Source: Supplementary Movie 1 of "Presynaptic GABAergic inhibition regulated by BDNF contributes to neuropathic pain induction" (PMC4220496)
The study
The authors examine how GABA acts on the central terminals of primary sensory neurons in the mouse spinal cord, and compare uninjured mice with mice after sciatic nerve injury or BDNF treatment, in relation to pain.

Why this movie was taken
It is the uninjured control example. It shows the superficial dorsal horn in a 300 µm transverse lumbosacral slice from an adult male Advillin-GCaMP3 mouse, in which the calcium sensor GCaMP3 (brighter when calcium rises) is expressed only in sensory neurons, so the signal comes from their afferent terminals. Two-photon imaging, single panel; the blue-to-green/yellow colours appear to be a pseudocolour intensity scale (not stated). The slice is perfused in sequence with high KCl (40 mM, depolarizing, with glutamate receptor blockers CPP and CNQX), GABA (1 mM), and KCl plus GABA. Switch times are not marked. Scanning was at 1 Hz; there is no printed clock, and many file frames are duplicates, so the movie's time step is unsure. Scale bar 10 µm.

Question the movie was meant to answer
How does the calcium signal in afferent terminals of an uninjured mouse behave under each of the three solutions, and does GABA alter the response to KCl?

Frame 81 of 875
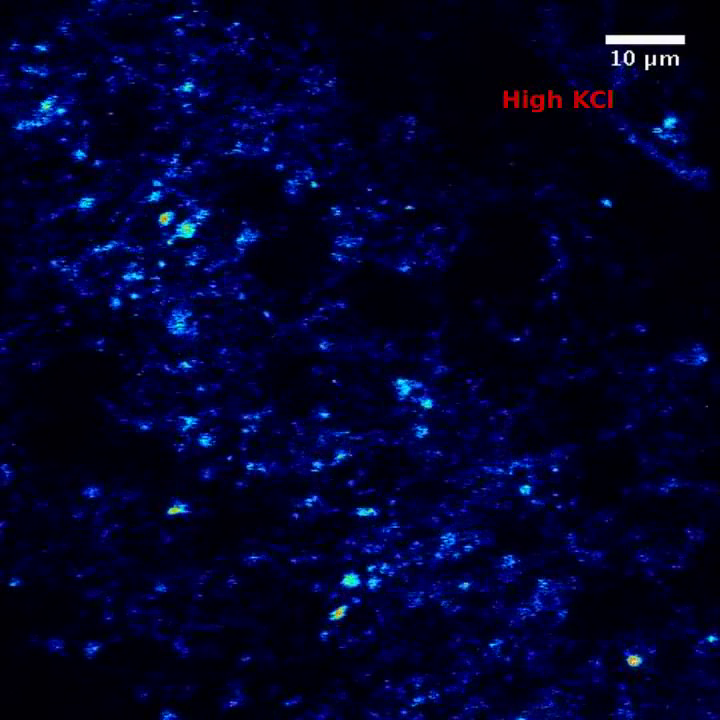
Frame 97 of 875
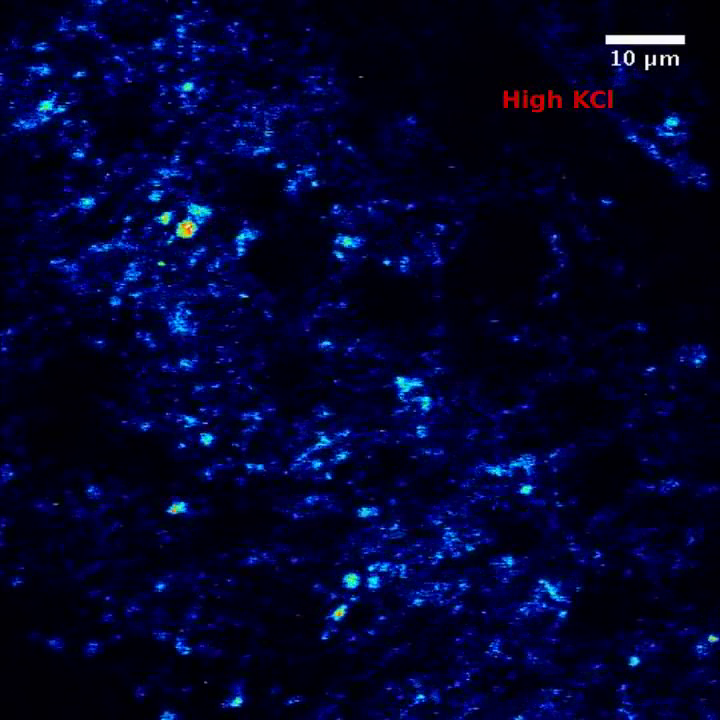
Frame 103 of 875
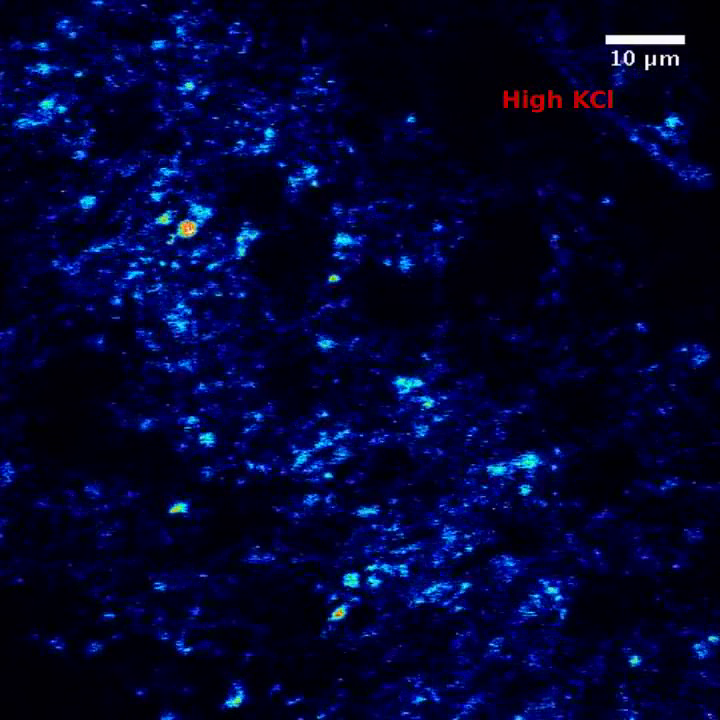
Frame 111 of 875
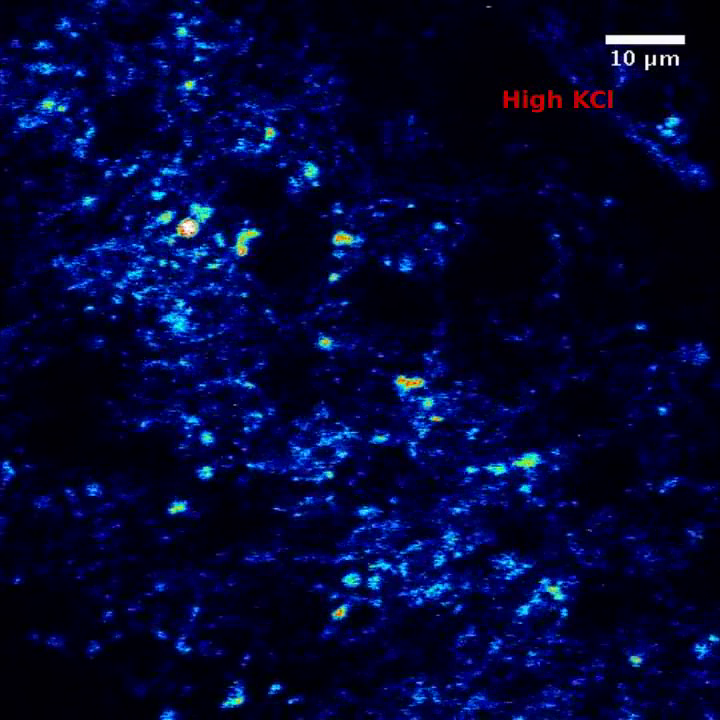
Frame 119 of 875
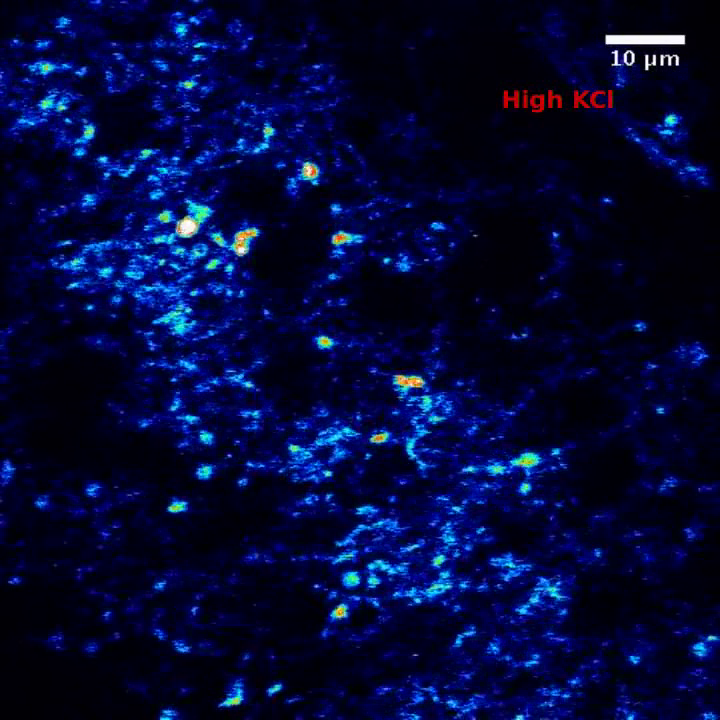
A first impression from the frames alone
GABA nearly abolishes the large, abrupt bouton responses but only scales down the graded population response. Seen: under KCl alone, about half a dozen clusters rise steeply to near the display ceiling while the dense fields rise gradually. With KCl plus GABA none of these clusters comes near the ceiling during the exposure (sheets 675-750), yet the dense fields keep roughly a third of their rise (notes 17-18). The rank order of terminals changes, so this is not one uniform scaling. Inference: the large responses may be regenerative (axon spikes or a calcium plateau) and blocked once GABA shunting or channel inactivation holds them below threshold, while the dense fields show graded, voltage-driven entry. Run-down confined to the strongest responders is an alternative.

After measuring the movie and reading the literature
GABA silenced potassium responses in bright and dim terminals
In one uninjured spinal cord slice, adding GABA left 17 of the 18 largest potassium-driven calcium responses below a fifth of their size, and most of the part that seemed to survive in dim nerve endings was a slow general brightening, so two kinds of response are not shown.

What cannot be tested comes first. The movie never returns to potassium alone, uses no channel blocker, and is the only control slice. So GABA as the cause, and any mechanism, remain inferences.

Sensory terminals here answer high potassium with calcium rises from faint to near the display ceiling. The first reader saw the largest vanish with GABA while dim fields kept a third, and proposed regenerative events blocked in large boutons and graded entry only scaled down elsewhere.

The loss of large responses is real in this slice: 17 of 18 kept less than a fifth, against 0 of 12 after nerve injury and 1 of 29 after BDNF. The order of terminals was lost, with correlation 0.02 over 420 points against 0.82 and 0.64.

Dim fields did keep 0.39 of the raw rise, but this is mostly not a scaled potassium response. If it were, dim places that answered more should keep more. In the other slices they do, with slopes of 0.74 and 0.73; here the slope is 0.073, and resting brightness predicts the remainder better. Points with no potassium response brightened too, 51 of 60 with both solutions and 49 of 60 with GABA alone. Dim terminals were not generally spared: 62 of 172 fell below a fifth raw, 112 of 172 after allowing for that brightening.

Several measurements go the other way. Corrected remainders still fall from 0.15-0.16 in small to 0.09 in large responders, with overlapping intervals, and the correction may over-subtract small ones. The weakest points have a slope of 0.304. Non-responders brighten in all three movies. Large responders rise a little faster. Abrupt steps occur in 43 of 63 larger responders under potassium and none of 63 later, which any near-abolition would give but which also fits blocked regenerative events. Yet amplitudes form one continuum and rise times overlap.

Rundown remains possible. The other slices answer twice on the same schedule, and one large cluster flashed at frame 777, but that is one of 18. Resting brightness held within 30% in 16 of 18, against a loss of focus.

The source paper reports that GABA inhibits potassium responses and that injury weakens this. Figure 4o,p plots large responses vanishing beside small ones that persist; Figure 6 and the supplement add no terminal imaging. Spike block by GABA-A shunting is established elsewhere.

Verdict: the abolition is published. The two-mechanism reading is not supported by this movie, though not excluded. The cause of the slow brightening is unknown.

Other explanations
1. Two mechanisms, regenerative events blocked and graded entry spared (first reader), about 12%. For: abrupt steps in 43 of 63 larger ROIs under KCl and 0 of 63 after frame 663; isolated jumps at (186,228) and (308,172); a small dim excess. Against: continuous amplitudes, overlapping rise times, larger 6-frame jump fraction in dim than in big ROIs (0.47 v 0.39), near-zero dim slope. TTX not tested.
2. Rundown after the first KCl, or failed delivery of the second, about 15%. For: nothing in this movie tests it; n=1. Against: the other two slices respond again on the same schedule; 1 large cluster, (186,228), flashed from 62 to 131 at frame 777, which says nothing of the other 17.
3. Focus loss, about 4%. For: map correlation with the first baseline fell to about 0.92; 2 of 18 large ROIs lost >30% of resting brightness. Against: 16 of 18 stayed within 30%.
4. Display ceiling or steep GCaMP3 response, about 4%. May exaggerate abolition (established knowledge). Against: a monotone scale alone keeps rank order, and gamma changes did not alter the slopes.

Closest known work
Nearest: PMC4220496 (opened), the source paper. Same slice type and result; GABA's inhibition of KCl responses is reported and plotted in Fig. 4. Left as new: only the check that the dim remainder follows resting brightness rather than the KCl response, a caution about reading this movie and not a new biological finding.
PMC5105942 (opened, passages): GABA-A conductance in DRG neurons and models blocks spikes by shunting and sodium channel inactivation. Same mechanism; no KCl and no terminal imaging of its own.
PMC7462615 (opened, passages): GABA-A receptors on dopamine axons shorten spikes and reduce axonal calcium with propagation distance. Same idea; other neurons, electrical stimulus.
PMC2565671 (opened, passages): picrotoxin increases afferent excitation in dorsal horn by voltage dye. Population signal, not boutons.
PMC7795800 (opened, passages): review citing the source paper; passages found do not sort by bouton.
PMC4605127, PMC8387147, PMC4413030: abstract openings only.

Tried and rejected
Two groups by amplitude: continuous histogram over 420 ROIs. Large responders as an abrupt class: rise 16 v 22 frames with overlap, jump fraction not higher. One uniform scaling of raw values: rejected, rank order lost. Gamma: no effect on slopes. Sorting bias as the whole cause of the dim excess: only partly; with symmetric bins the gradient shrinks but does not reach zero. Non-responder gain as control-only: rejected, 0.15-0.22 in all three movies; the rise under GABA alone is what sets the control apart (mean 2.8 v 0.2 and 0.02). Pixel correlation of dKG with dK was 0.42 in control v 0.94 and 0.83, so not zero. Flashes outside KCl as a general test of excitability: the step search found none in control; the frame-777 flash is one event, below that threshold.

